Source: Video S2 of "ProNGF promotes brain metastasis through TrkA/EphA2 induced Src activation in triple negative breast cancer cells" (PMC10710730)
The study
The authors treat breast cancer cells with proNGF, the precursor of nerve growth factor, and test how the receptors TrkA and EphA2 and the kinase Src take part in steps of brain metastasis.

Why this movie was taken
It is the EphA2 knock-down condition of a live Src-activity experiment; a companion movie uses control siRNA. The cells are human MDA-MB-231 expressing kinase-dead TrkA (Y670F-Y674F-Y675F), transfected with siRNA against EphA2, kept in low serum for 2 h before imaging, and given proNGF (0.5 nM). They carry an ECFP/YPet FRET biosensor for Src with a prenylation site. Single panel, laser scanning confocal, 63x oil. Colour shows the emission ratio, used as a Src activity channel; no colour key is shown, so brighter meaning higher activity is presumed. Scale bar 15 µm. Frame interval, duration and moment of proNGF addition are not given; many frames are repeats.

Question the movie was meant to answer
With EphA2 knocked down, does the Src biosensor signal change in level or location over time with proNGF, and if so where in the cell?

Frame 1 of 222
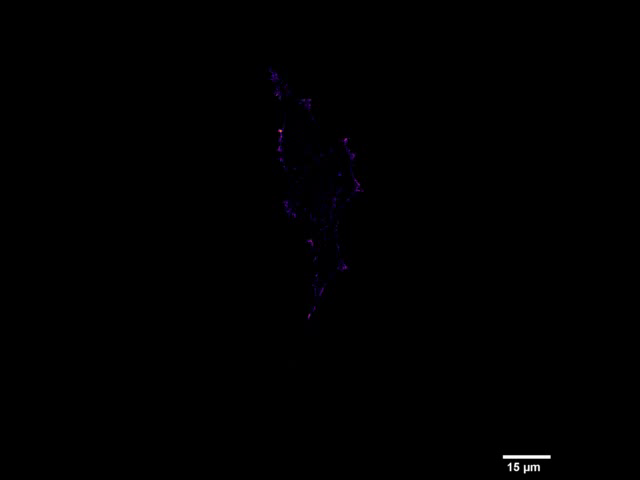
The Src sensor reports low activity over most of what looks like one elongated MDA-MB-231 cell, about 75-80 µm long, with signal confined to small patches along its margin. Src is normally held closed by its own SH2 and SH3 contacts; when receptors or integrins release it, it phosphorylates adhesion and cytoskeletal proteins at the membrane. In sensors of this type, Src phosphorylates a substrate peptide, an SH2 domain binds it, and energy transfer between ECFP and YPet changes. The prenyl group anchors the sensor to membrane, so it samples Src there.

TrkA in these cells can still bind proNGF but cannot signal through its own kinase, so a Src response would need another route. EphA2 is the candidate being tested: if it links TrkA to Src, its depletion should blunt any response to proNGF.

For now, the patches sit at corners and protrusion tips and along the concave edges between them, with one much brighter spot on one flank, while the cell body is nearly dark. These are probably ruffles or adhesion sites with residual Src activity, since adhesion can sustain Src in low serum. Folded membrane or dense sensor could also contribute if the display is weighted by intensity. Whether proNGF is already present is unknown, so this frame serves only as a starting reference.

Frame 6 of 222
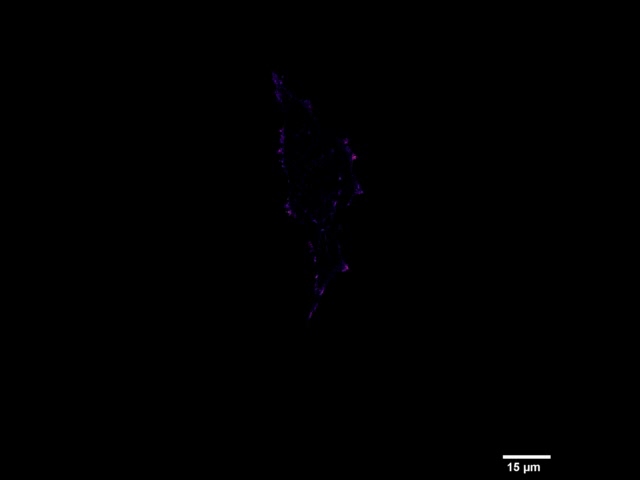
Src activity stays low overall and keeps to the cell margin, with no cell-wide rise and no new activity in the cell body. What changes is the balance among existing sites. The flank spot that stood out at the start has already dropped to the level of its neighbours by the next distinct image, while one patch on the opposite flank and the lower side corner look somewhat brighter.

Such exchange would fit local turnover, in which Src is released at individual ruffles or adhesions and phosphatases such as PTP1B reverse its substrate phosphorylation. With changes this small, though, membrane folding, focus or noise in the ratio could do the same. The early hot spot was therefore transient and should not count as a stable baseline.

The corners hold their positions, as anchored adhesions would, except that the upper tip draws in by about 1 µm, perhaps a small retraction. Nothing yet resembles a proNGF response, but without the time of addition this cannot be credited to EphA2 loss.

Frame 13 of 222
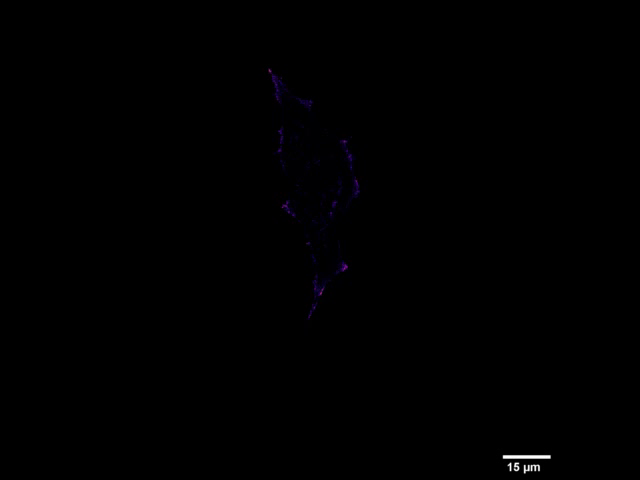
The cell keeps remodelling its edge without raising Src activity overall: sensor signal stays low, marginal and nearly absent from the cell body. On one flank, the small projections change shape and then flatten into a smoother edge drawn in by about 1 µm, and their brightest spot fades. Meanwhile the upper tip extends by 1-2 µm with a new bright point at its end, and the opposite-side corner pushes out slightly as its signal, briefly brighter, spreads along the edge.

This probably reflects actin-driven protrusion balanced by retraction, with Src switched on briefly where adhesions form or turn over. The bright tip could also be thin or folded membrane, or ratio noise. The tip's earlier drawing-in now looks like part of a back-and-forth movement rather than sustained retraction.

The lower side corner holds its place and signal, consistent with a longer-lived adhesion. These local exchanges show that EphA2-depleted cells can still remodel their edges, but do not yet amount to a proNGF response.

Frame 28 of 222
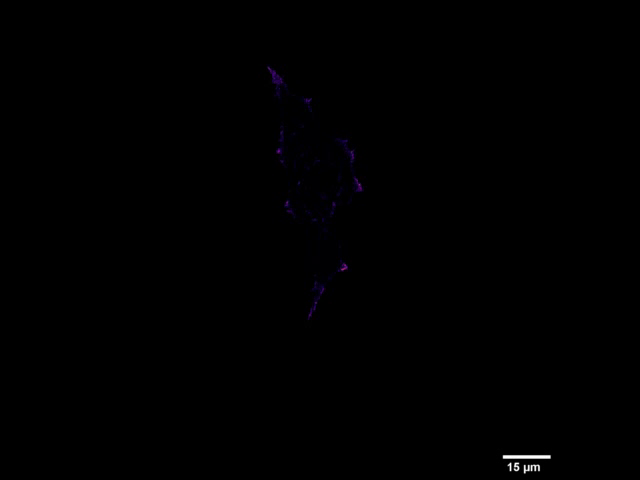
Src activity still shows no cell-wide rise. The clearest change is on one flank, where a rounded bulge sharpens into a pointed corner about 1 µm further out. The point forms first and lasts through the interval. Its sensor signal peaks later and then partly fades, while a spot further along the same edge flashes only briefly. This order would fit a small protrusion that advances and then adheres, with integrin engagement releasing Src for a short time, though membrane folded at the point could brighten it too.

The neck joining the body to the tail loses sensor signal along its margin, falling stepwise to about a third and leaving a dark gap between them. Contacts there may be letting go, or that margin may have lifted out of the focal plane.

The opposite corner draws in by about 1 µm, so the edge is being redistributed more than spread. At the upper tip, the single bright point gives way to signal spread over the wedge behind it, so activity there is shared out rather than lost. The lower side corner again keeps its place and signal, strengthening the case for a long-lived adhesion. With EphA2 depleted, Src signal remains local, but the unknown time of proNGF addition still prevents calling this a blunted response.

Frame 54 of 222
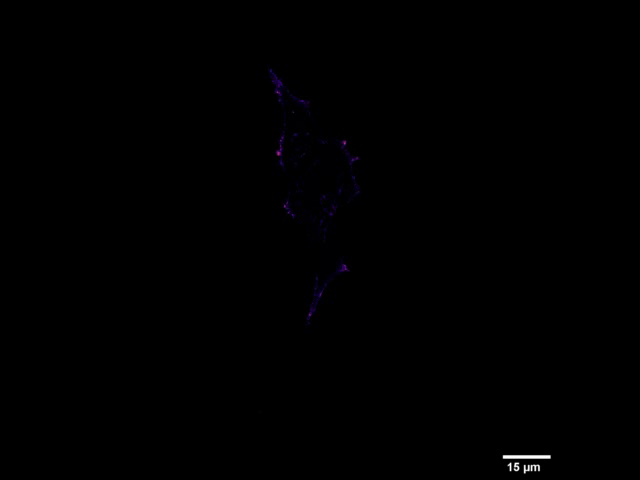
With EphA2 depleted, the cell still shows no cell-wide rise in Src activity; it redistributes activity along its edge. The pointed flank corner loses most of its sensor signal in steps and draws in slightly, consistent with an adhesion or ruffle being dismantled. Further up that flank, the edge brightens at one site before a thin projection about 1-2 µm long appears there, and the shoulder above brightens again after an earlier flicker. Src may be locally promoting actin and adhesion remodelling there, though a single late projection cannot establish that order as causal.

On the opposite flank, one spot strengthens midway and persists, outlasting most earlier flashes, perhaps a maturing adhesion or a fold of membrane. The upper tip draws in by about 1 µm. The lower side corner keeps its place but its signal fluctuates and ends dimmer, so its anchorage seems steadier than its Src activity. This is still not a recognisable proNGF response.

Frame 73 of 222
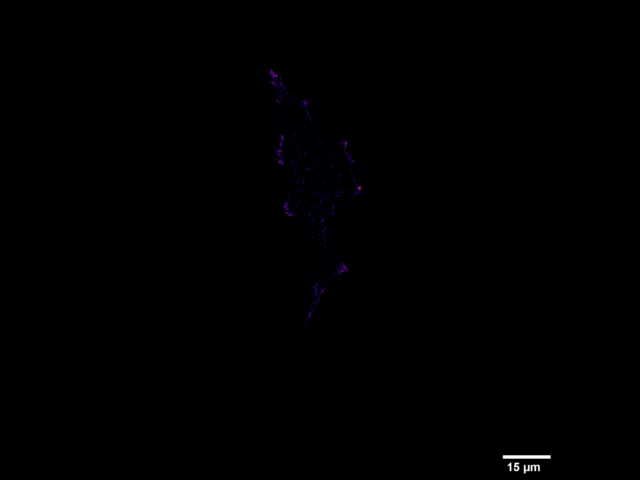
With EphA2 depleted, the cell reuses an established edge site rather than raising Src activity throughout. The pointed flank corner, nearly dark at the start, regains sensor signal stepwise and ends as a compact bright spot at almost the same place. Its earlier fading therefore need not have meant dismantling; the adhesion or ruffle may have persisted while its Src activity cycled.

The thin projection further up soon shortens and merges into a smoother edge, so it was probably a brief exploratory protrusion that never anchored firmly. The shoulder above it loses signal early and regains it late, again without moving much.

On the opposite flank, the persistent spot breaks up into several patches along the margin, perhaps as one adhesion or fold gives way to smaller ones. Faint puncta in the cell body are slightly more visible at the end, but focus or sensor on internal membranes could explain them. Src activity remains local and fluctuating, with no clear proNGF response.

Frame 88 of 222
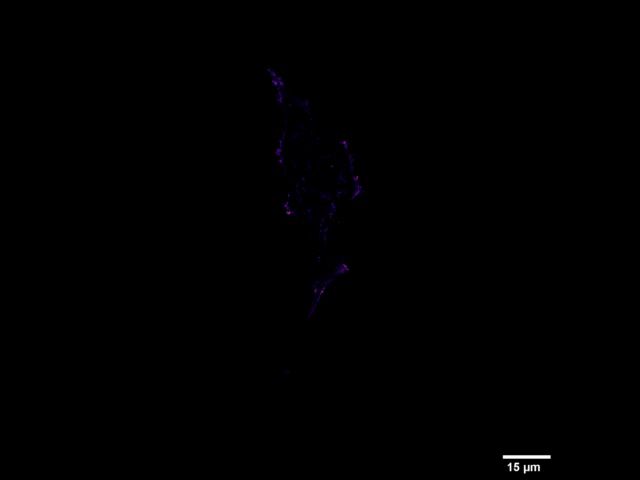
With EphA2 depleted, Src activity remains confined to edge sites that brighten and fade out of step, rather than rising together as a cell-wide stimulus might make them. The compact spot at the pointed flank corner is lost by the next distinct image. The corner itself stays, broadening into a small splayed cluster, and a separate spot appears just above it at the end. This would fit one adhesion or ruffle giving way to several smaller contacts, though refolded membrane could look similar.

The lower side corner holds its place while its signal rises midway and then partly fades, so its earlier dimming was probably fluctuation rather than decline. The small projection below the upper tip dims early and stays diffuse, perhaps because it is flattening or losing its contact. The lower tail may be shortening by 1-2 µm, but its end is too faint to be sure. The slightly clearer body puncta noted earlier do not build up. There is still no recognisable proNGF response.

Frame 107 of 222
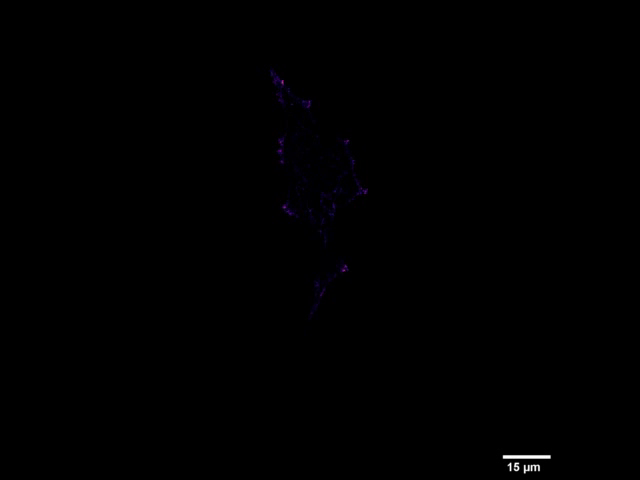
With EphA2 depleted, the cell pushes one edge site outward without raising Src activity as a whole. The pointed flank corner advances by about 1.5-2 µm early and largely holds that position. Its sensor signal peaks only after most of the advance, then fades. This repeats the order seen when the corner first sharpened, strengthening the idea of protrusion followed by new adhesion, with integrin engagement briefly releasing Src. Membrane folding at the point remains an alternative.

At the corner across the cell body, the brightest spot alternates between two sites about 2 µm apart along the margin, moving over, back and over again. Two neighbouring contacts taking turns would fit this better than one adhesion sliding. The lower side corner again fluctuates in place.

The small projection below the upper tip ends with a compact bright spot, so its earlier diffuse phase need not have meant a lost contact. The tail keeps its reach through most of the interval but drops to about half its signal in the last image, perhaps as it loosens or leaves the focal plane. These exchanges stay local, with no recognisable proNGF response.

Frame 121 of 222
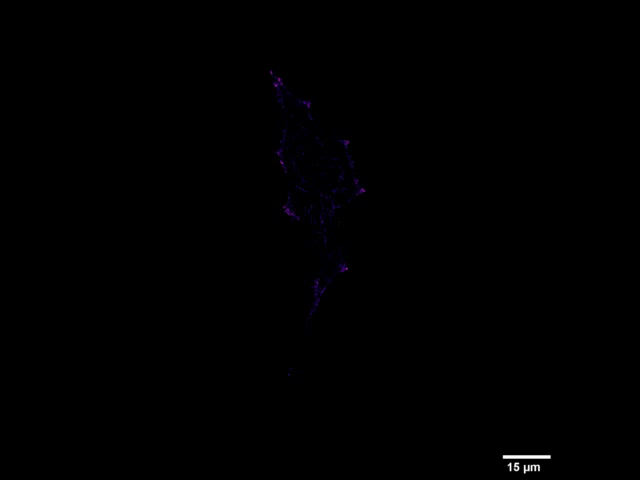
With EphA2 depleted, the cell keeps shifting Src activity among edge sites, now including its tail, without a cell-wide rise. At the corner across from the pointed flank corner, sensor signal jumps about 2 µm along the margin, peaks midway, then spreads into a dimmer, longer patch. This would fit a brief burst of Src release as one contact gives way to several, though refolded membrane could look similar. The pointed corner itself tightens from a splayed cluster into a compact point without advancing further.

The tail stays dim, then regains patches along its fork, and a signal about 18 µm beyond its visible end, barely detectable in some earlier images, brightens enough to see. It lies roughly in line with the tail, so the cell may have a long trailing process whose far contact flickers. A neighbouring cell, a membrane remnant or a focus change is equally possible, so the original length estimate may be too short.

The upper tip exchanges its bright spot for several new ones. There is still no recognisable proNGF response.

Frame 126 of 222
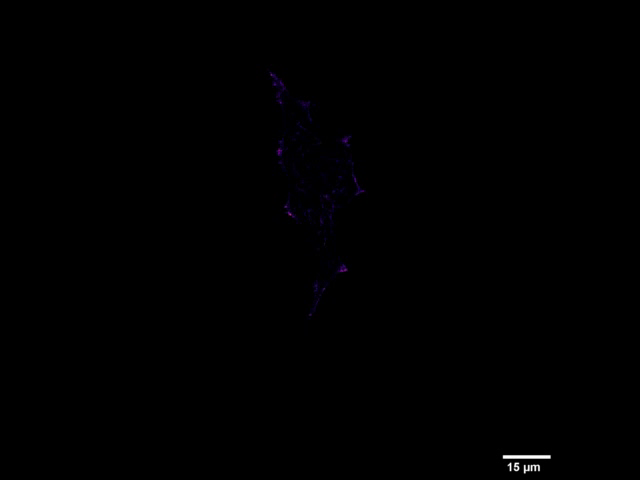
With EphA2 depleted, the cell again concentrates and disperses Src activity at separate edge sites, with no cell-wide rise. At the corner across from the pointed flank corner, the long patch quickly condenses into a compact bright spot that persists while dimming slightly. The burst there had therefore not simply dispersed into lasting smaller contacts; Src may be cycling within one adhesion region. Further up the same flank, the brightest spot shifts about 3 µm toward the upper tip, probably as activity fades at one contact and rises at another.

The pointed corner dims into a small splayed tip joined to a thin, straighter margin. That shape would fit an edge pulled taut between anchored sites, although focus or membrane folding could contribute. The shoulder above extends by about 1 µm.

The faint signal beyond the tail disappears immediately, weakening the case for a long trailing process, while the visible tail dims and then partly recovers. There is still no recognisable proNGF response.

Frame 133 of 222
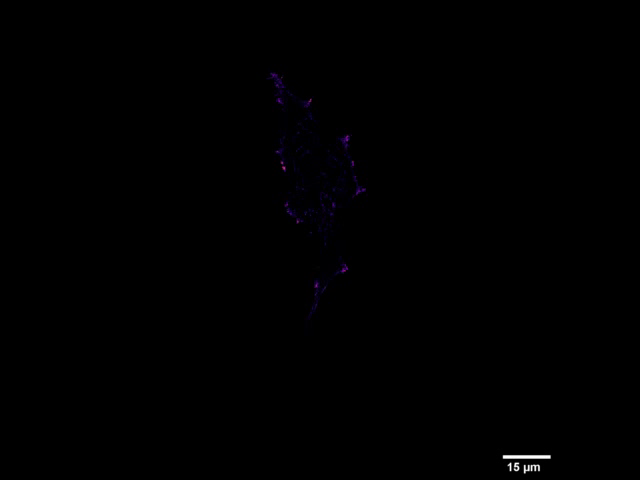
With EphA2 depleted, the cell relocates Src activity along its margins rather than raising it throughout. On the flank across from the pointed corner, the upper spot sharpens on a small point while a second appears below it. The first then dims as a brighter pair forms about 4-5 µm toward the tail, reversing the earlier shift. Because old and new spots briefly coexist, this looks more like one contact taking over from another than a single adhesion sliding, though membrane folds could do the same.

The compact spot at the corner lower on that flank fades in place, and a new one appears about 3 µm along the edge, so it did not persist as I suggested.

Late in the interval, the projection below the upper tip, the shoulder and the tail fork also brighten, while the tail end dims. Several edge sites rising together is worth following, but so far it rests on one image, and the cell body stays nearly dark. This is not yet a recognisable proNGF response.

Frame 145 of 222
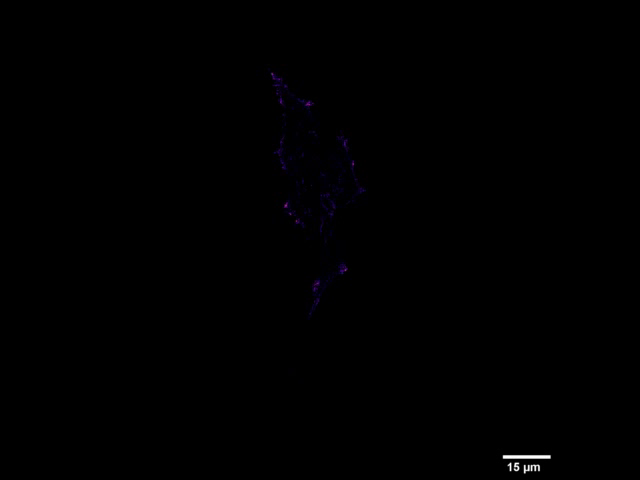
With EphA2 depleted, Src activity falls back at several edge sites, so the joint brightening seen last time did not build into a wider response. On the flank across from the pointed corner, the bright pair shrinks to one short streak and then fades into a dim margin. The replacement contact I inferred there was itself brief, as expected if phosphatases quickly reverse Src's substrate phosphorylation.

The shoulder keeps its signal longer, then dims late as its outer end draws in by about 1 µm and weak activity remains along the edge below. This may be a protrusion losing its contact, or membrane unfolding. The pointed corner also dims but holds its place, so its anchorage probably does not need continuously high Src activity.

The corner lower on the opposite flank re-forms compact spots late, and the tail fork dims, then recovers. A very faint signal reappears about 18 µm beyond the tail, near its earlier site; that recurrence makes a real process, neighbouring cell or remnant more plausible than I last suggested. No recognisable proNGF response has emerged.

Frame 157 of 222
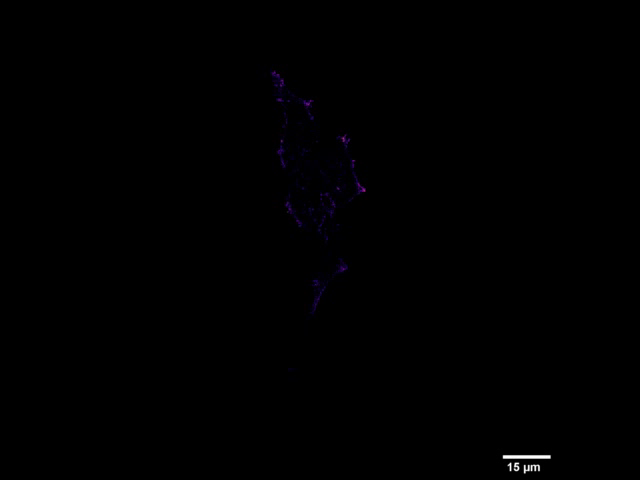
With EphA2 depleted, the cell shifts the balance of Src activity toward the flank bearing the pointed corner, again without a cell-wide rise. The pointed corner regains sensor signal in steps, first as a small spot and then along both edges of its tip, while barely moving. This reactivation without an advance fits renewed Src cycling at an anchored adhesion, although newly folded membrane could brighten the same wedge. The shoulder above flashes, dims, then brightens as a small forked cluster, so its activity is less steady.

The corner across the cell loses its compact spots to a dimmer row of puncta, perhaps as one contact splits into smaller ones. The tail fork also dims, and the lower side corner keeps its shape without its brightest point.

A loop of puncta in the lower cell body is slightly clearer at the end, possibly sensor on internal or folded membrane. The faint signal beyond the tail recurs near the same place, favouring a real structure of unknown identity. There is still no recognisable proNGF response.

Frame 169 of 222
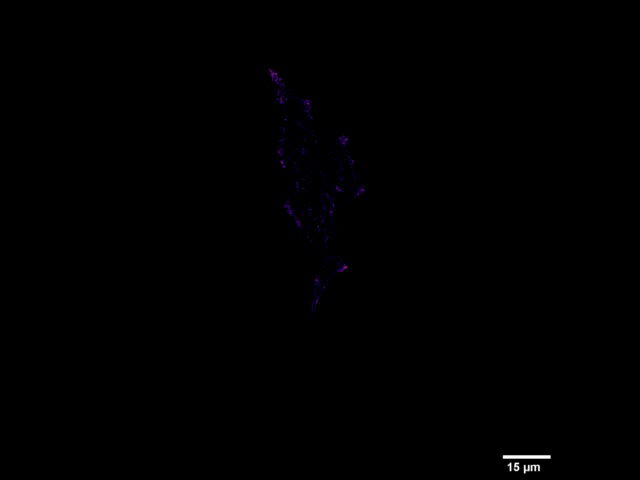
With EphA2 depleted, Src activity falls back at the pointed flank corner while rising at a few separate sites, so there is still no cell-wide increase. The pointed corner loses its bright wedge by the next distinct image and stays a dim, diffuse patch in the same place, and the margin linking it to the cell body fades. Its reactivation was therefore brief, probably because phosphatases outpaced Src at a contact that remained anchored, though membrane unfolding would look similar.

About 8 µm inward from that corner, a single punctum grows into a small patch that persists. This could be a contact beneath the cell, a fold or an internal vesicle carrying sensor. The lower side corner regains a compact bright spot stepwise without moving, again suggesting Src cycling at a stable adhesion.

The loop in the lower cell body lasts through most of the interval, about 4 by 6 µm, then becomes patchier. Its persistence favours a real membrane structure over noise. There is still no recognisable proNGF response.

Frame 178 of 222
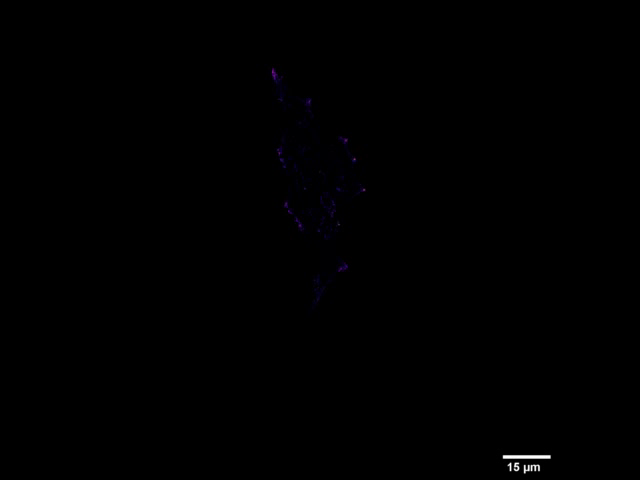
With EphA2 depleted, the cell shows Src activity at a few small edge points, but its overall dimming here cannot be read as Src switching off. One image within the interval is almost black, with under 5% of the preceding signal everywhere at once, and the known sites are back in place in the next. Membrane-wide dephosphorylation with such complete local recovery is unlikely, so a missed acquisition or lost focus is far more probable.

Before that image, the pointed flank corner brightens as a pair of spots. Afterwards it is one dimmer point with almost no advance, again consistent with an anchored contact. A site between it and the shoulder ends as a compact spot, and the shoulder condenses similarly. Together these may be small adhesions holding a taut flank.

The upper tip also concentrates its signal at its end as the stretch behind it darkens, the lower side corner loses its bright spot and the tail dims. Edge signal is down by about a fifth while the body is not, which fits a slightly different focal plane as well as lower edge activity.

The patch inward from the pointed corner dims but remains, and the loop in the lower cell body is clear near the same place, supporting real membrane structures. There is still no recognisable proNGF response.

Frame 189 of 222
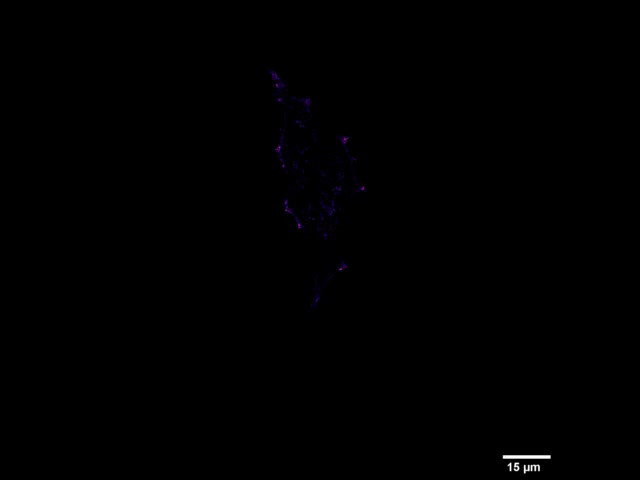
With EphA2 depleted, the cell first dims further and then recovers Src activity at several edge sites, with no strong cell-wide rise. Total signal reaches its lowest usable level in the first image of this interval and then climbs back by about a quarter without exceeding its level before the nearly black image. The joint dip and rebound therefore probably owe much to recovering focus rather than to Src.

The compact spot between the shoulder and the pointed corner fades by the next distinct image, so it was brief. A faint nub stays on the thin margin there, so any contact may have outlived its Src activity. The shoulder dims, then returns as a forked cluster, and the pointed corner broadens and re-condenses almost in place.

On the opposite flank, the lower row of puncta resolves late into a concave edge between two bright ends. That shape fits membrane pulled taut by contractile actin between adhesions, though a focus change could also sharpen it. The upper tip disperses its bright end into spots further back.

The loop in the lower cell body breaks into scattered puncta while faint body signal becomes slightly more visible, possibly from internal membrane moving or a different focal plane. This is still not a recognisable proNGF response.

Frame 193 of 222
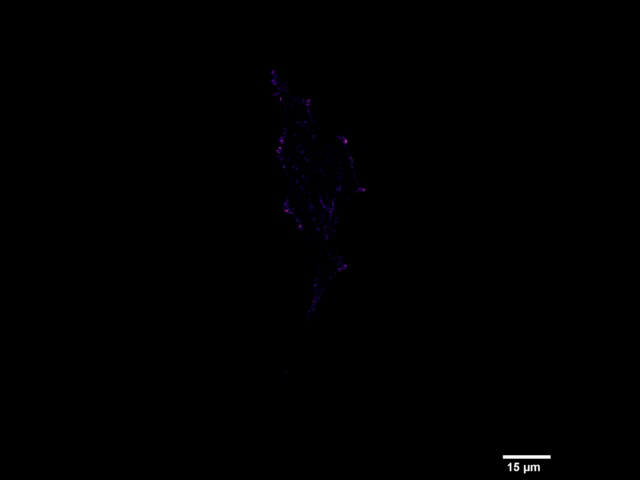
With EphA2 depleted, the cell redistributes Src activity among small sites on both flanks, while weak signal rises by about a third through the upper and lower body and the tail becomes clearer. The shoulder's forked cluster condenses into a bright outer spot, and the margin below it brightens around the former nub; the pointed corner stays anchored. Across the cell, a second spot appears about 2 µm from the existing one, probably as neighbouring contacts become active. On the lower concave edge, the tailward end dims while the other end brightens and the shape persists, so tension there may outlast local Src activity.

The lower side corner loses its bright point, whereas scattered body puncta resolve into branching strands, perhaps membrane folds or tubules. The tail is traceable about 2-3 µm further, and the faint signal beyond it returns. Body, tail and remote signal rising together in a single step points partly to focus, but a modest gain of Src activity on internal membrane cannot be excluded. Edge signal rises less and remains the brightest part of the cell. There is still no recognisable proNGF response.

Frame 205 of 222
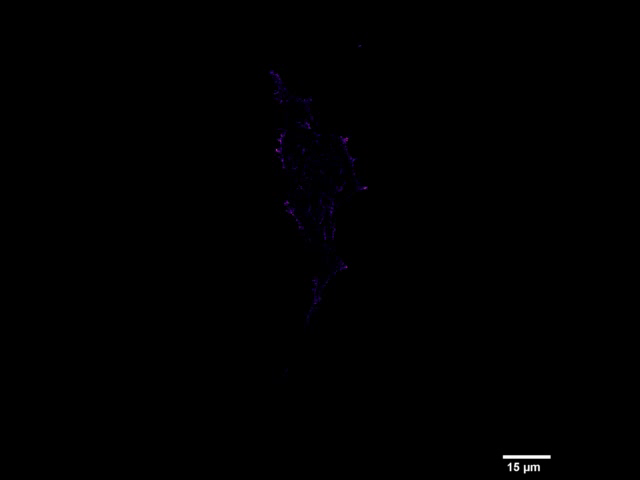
With EphA2 depleted, the cell passes Src activity between edge sites, with no cell-wide rise. The shoulder loses its bright outer spot first, while the nub about 6 µm below flashes and then fades. The shoulder later regains a smaller cluster, so the nub's gain was brief. This alternation would fit contacts sharing a taut margin but cycling independently; membrane folding could mimic it. The pointed corner stays anchored and active.

Across the cell, the brightest spot moves tailward along the margin, then disperses into a chain of puncta. The lower concave edge also swaps its brighter end while keeping its shape, again suggesting steadier tension than Src activity. The projection below the upper tip dims, while a weak patch about 7 µm below it, already faintly present, more than doubles its peak late in the interval. That could be a membrane fold or a small contact under the cell gaining activity.

In the lower body, the branching strands straighten into two nearly parallel lines toward the tail, probably membrane folds or tubules aligned by tension along the cell, and the weak body signal keeps its recent gain. The faint signal beyond the tail persists, favouring a real structure. There is still no recognisable proNGF response.

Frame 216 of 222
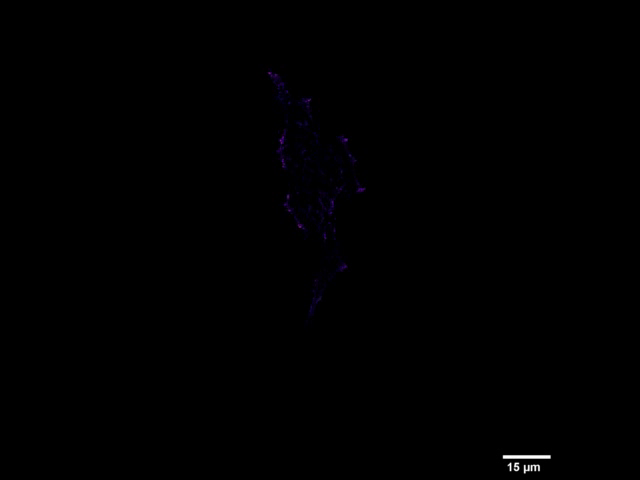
With EphA2 depleted, the cell continues to trade Src activity between edge sites, with its brightest points softening rather than building into a cell-wide rise. The pointed corner and shoulder lose their compact bright spots and become more diffuse while staying within about 1 µm of their positions. The nub between them flashes and fades again, so this taut flank probably keeps its anchorage while Src cycles at its contacts.

Across the cell, the lower concave edge holds its shape as its brightest spot ends up at the tailward end, again consistent with tension outlasting local Src activity. The upper tip first brightens behind its end, then at the end itself. The patch below the upper projection drops back to its earlier faint level but keeps its place, so its brightening was a flash at a lasting structure.

The paired lines in the lower body persist but become branched and patchier, favouring real membrane structures, and weak body signal stays at its recent higher level. The tail fork dims and the signal beyond it disappears; focus may contribute, although a focus change alone would probably have dimmed the body too. There is still no recognisable proNGF response.

